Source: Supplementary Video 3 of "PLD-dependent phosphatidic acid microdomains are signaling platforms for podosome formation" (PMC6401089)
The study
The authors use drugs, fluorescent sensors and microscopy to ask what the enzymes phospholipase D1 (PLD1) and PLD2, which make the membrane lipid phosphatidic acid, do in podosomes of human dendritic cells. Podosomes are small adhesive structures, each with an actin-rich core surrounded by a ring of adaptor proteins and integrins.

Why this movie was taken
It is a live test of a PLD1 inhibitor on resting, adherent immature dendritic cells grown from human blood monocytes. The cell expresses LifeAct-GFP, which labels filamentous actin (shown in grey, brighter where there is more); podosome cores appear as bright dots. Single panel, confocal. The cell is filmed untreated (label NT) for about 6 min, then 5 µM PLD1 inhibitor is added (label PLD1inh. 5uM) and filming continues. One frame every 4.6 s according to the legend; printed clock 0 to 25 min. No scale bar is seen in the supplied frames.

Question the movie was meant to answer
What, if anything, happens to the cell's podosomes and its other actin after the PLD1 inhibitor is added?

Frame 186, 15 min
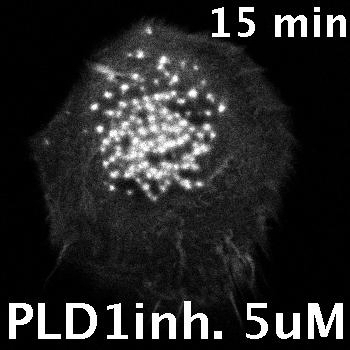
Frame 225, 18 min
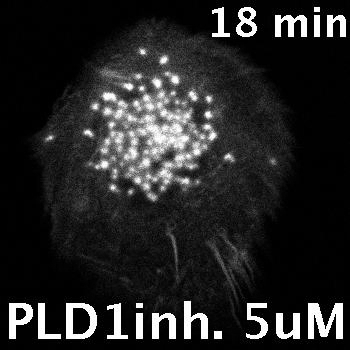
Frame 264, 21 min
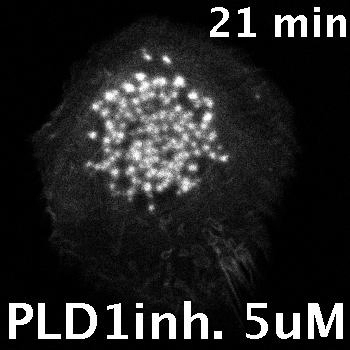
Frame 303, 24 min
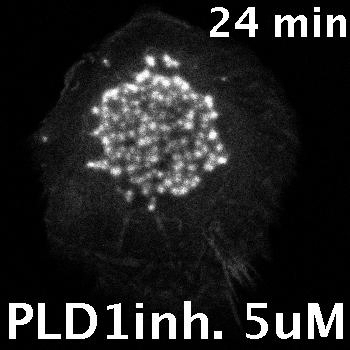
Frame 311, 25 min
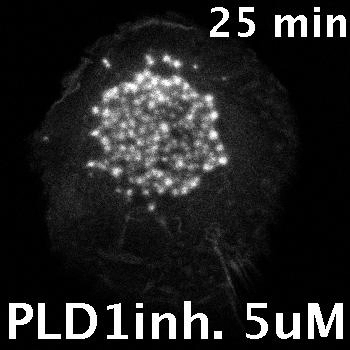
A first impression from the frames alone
The array changes from a filled cluster to a bright, tangentially fused rim around a dimmer core field. Seen: some rim cores are already enlarged or doubled at about 17-19 min, while the interior is still bright. By 23-24 min they lengthen along the border and almost fuse into an arc, and the outline has become compact and rounded. The interior stays populated but dims; the arc partly resolves into cores by 25 min. Enlargement of the rim thus seems to begin before the strongest interior dimming. Established: podosome clusters can reorganise into rings or belts in other cells, notably osteoclasts. Inference: an incipient ring-like state, with actin or nucleators redistributed to the border, tension concentrated there, or doming of the ventral surface under the array. Tilt or defocus of the centre remains a real alternative.

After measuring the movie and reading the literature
Podosome patch grows a bright upper rim
Late in this film of one drug-treated immune cell, the actin dots along the upper edge of its adhesion patch grow larger and partly join while the dots in the middle dim; the cause is untested, and it looks more like known podosome dynamics than a new ring structure.

First, what could not be settled: there is one cell, one focal plane and no vehicle movie, so neither a change in core height nor a drug effect can be tested. None of the five other movies opened shows the transition developing, including the only other PLD1-inhibitor cell.

The first reader's picture itself holds. Between about 17 and 25 min the podosome array changes from centre-bright to border-bright: scaled to the array mean, the border shell rises from 0.76 to 0.98 and the innermost falls from 1.33 to 0.91. Centre cores dim about 30% while rim peaks stay level against a 20% fall in cytoplasmic signal; the rim is partly clipped. Upper-rim cores widen from 5.2 to 7.6-7.9 pixels, mostly by frame 252, before the deepest central dimming; lower-rim cores do not.

The "fused arc" is better called swollen neighbours touching. Gaps along the upper rim fill from 0.35 to 0.64 of peak, but cores can still be followed, growing largely in place, and split cores show no consistent tangential stretching. The interior remains populated, so it is not a ring. Contraction came first; the apparent late re-expansion is partly the mask absorbing two detached cores.

Simple central defocus is unlikely, because centre cores narrow as they dim, whereas known blurred frames lose sharpness. Loss of out-of-plane haze, doming, or mild blur of the rim, whose sharpness falls, stays open.

I favour ordinary cluster dynamics, at about even odds. Dendritic-cell clusters carry actin waves from the centre outward; here the shells peak in roughly that order, with six of seven in sequence in raw signal and about five in scaled signal. Macrophages keep larger precursor podosomes at the leading edge. A centre-to-border shift also occurred before drug and then reversed. That comparison is weaker than it looks: before drug the height of centre cores rose as haze cleared, whereas late in the movie it fell. The early swing therefore does not show that the late event is drug-independent; it only shows that the brightness pattern can shift this way without drug.

The paper's Fig. 2c shows this cell at 24 min with the bright upper border, without comment in the passages read; Fig. 2b counts only cells with podosomes. The nearest paper opened is PMC10202956. What remains new is a single example of swollen, touching upper-rim cores over a thinning interior, with its cause untested.

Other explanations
Focus, tilt, doming or loss of out-of-plane central haze: about 30%. Against plain centre defocus: centre cores narrow 5.9 to 4.4 px and normalised sharpness rises 0.077 to 0.095 while dimming; known blur lowers it (0.02-0.06 at hazy f9-20; Supp. Video 8 f70-75). For: centre trough falls 117 to about 75 as haze clears, and rim sharpness falls 0.129 to about 0.10 while upper-rim cores widen, as mild local rim blur could give, though upper-rim peaks rise to 247 and clipping also widens cores. Needs z-stacks; untested.
PLD1 inhibitor effect: about 12%. For: contraction starts after addition, and the late fall of central core height was not seen before drug. Against: the second PLD1-inh cell (1 of 1) does not develop it. Vehicle untested.
Incipient osteoclast-like belt: about 5%. Against: about 90-97 cores remain, 28-35 central; the arc is mainly upper.
Bleaching or display as sole cause: about 3%. Bleaching and the general decline cannot create a spatial contrast; exposure-like steps at f1-3 and f82-88 lie outside the window.

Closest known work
Nearest: PMC10202956 (opened, passages): same - LifeAct DC clusters with radial waves running from centre outward; differs - no swollen, touching border arc in the passages read, no PLD drug.
PMC5062568 (opened, passages): actin travelling waves in DC clusters and centre-outward spread on reformation; differs - cluster reassembly, not a surviving cluster.
PMC5802837 (opened, passages): larger dynamic precursors at the periphery, smaller successors inside; differs - macrophages, a standing subpopulation rather than a timed change.
PMC9189428 (opened, passages): peripheral traction ring with central indentation; differs - Lifeact dots evenly scattered.
PMC5765046 (opened, passages): rosettes arise de novo or by fission in Src-transformed fibroblasts; different cell and structure.
PMC1779809, PMC3457939, PMC5979552: osteoclast belt/sealing zone, only abstracts seen.
Left as new: one DC in which upper-rim cores swell and touch while interior cores thin.

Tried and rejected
Could not be run: z-focus, vehicle comparison, myosin or WASP. Amplitude ratios in several other movies were numerically unstable (local minima fell near zero at the mask edge) and are not used; absence in other movies rests on viewing. Fixed-threshold largest-object length was dominated by edge objects at f130-240 and dropped. Whole-rim core elongation did not support tangential stretching. Late upper-rim mask takes in two detached cores. No repeated frames. Positive controls for defocus: hazy f9-20 and blurred f70-75 of Supp. Video 8 lower the sharpness measure. The PLD-inhibitor rim/ring search returned only osteoclast-related work.

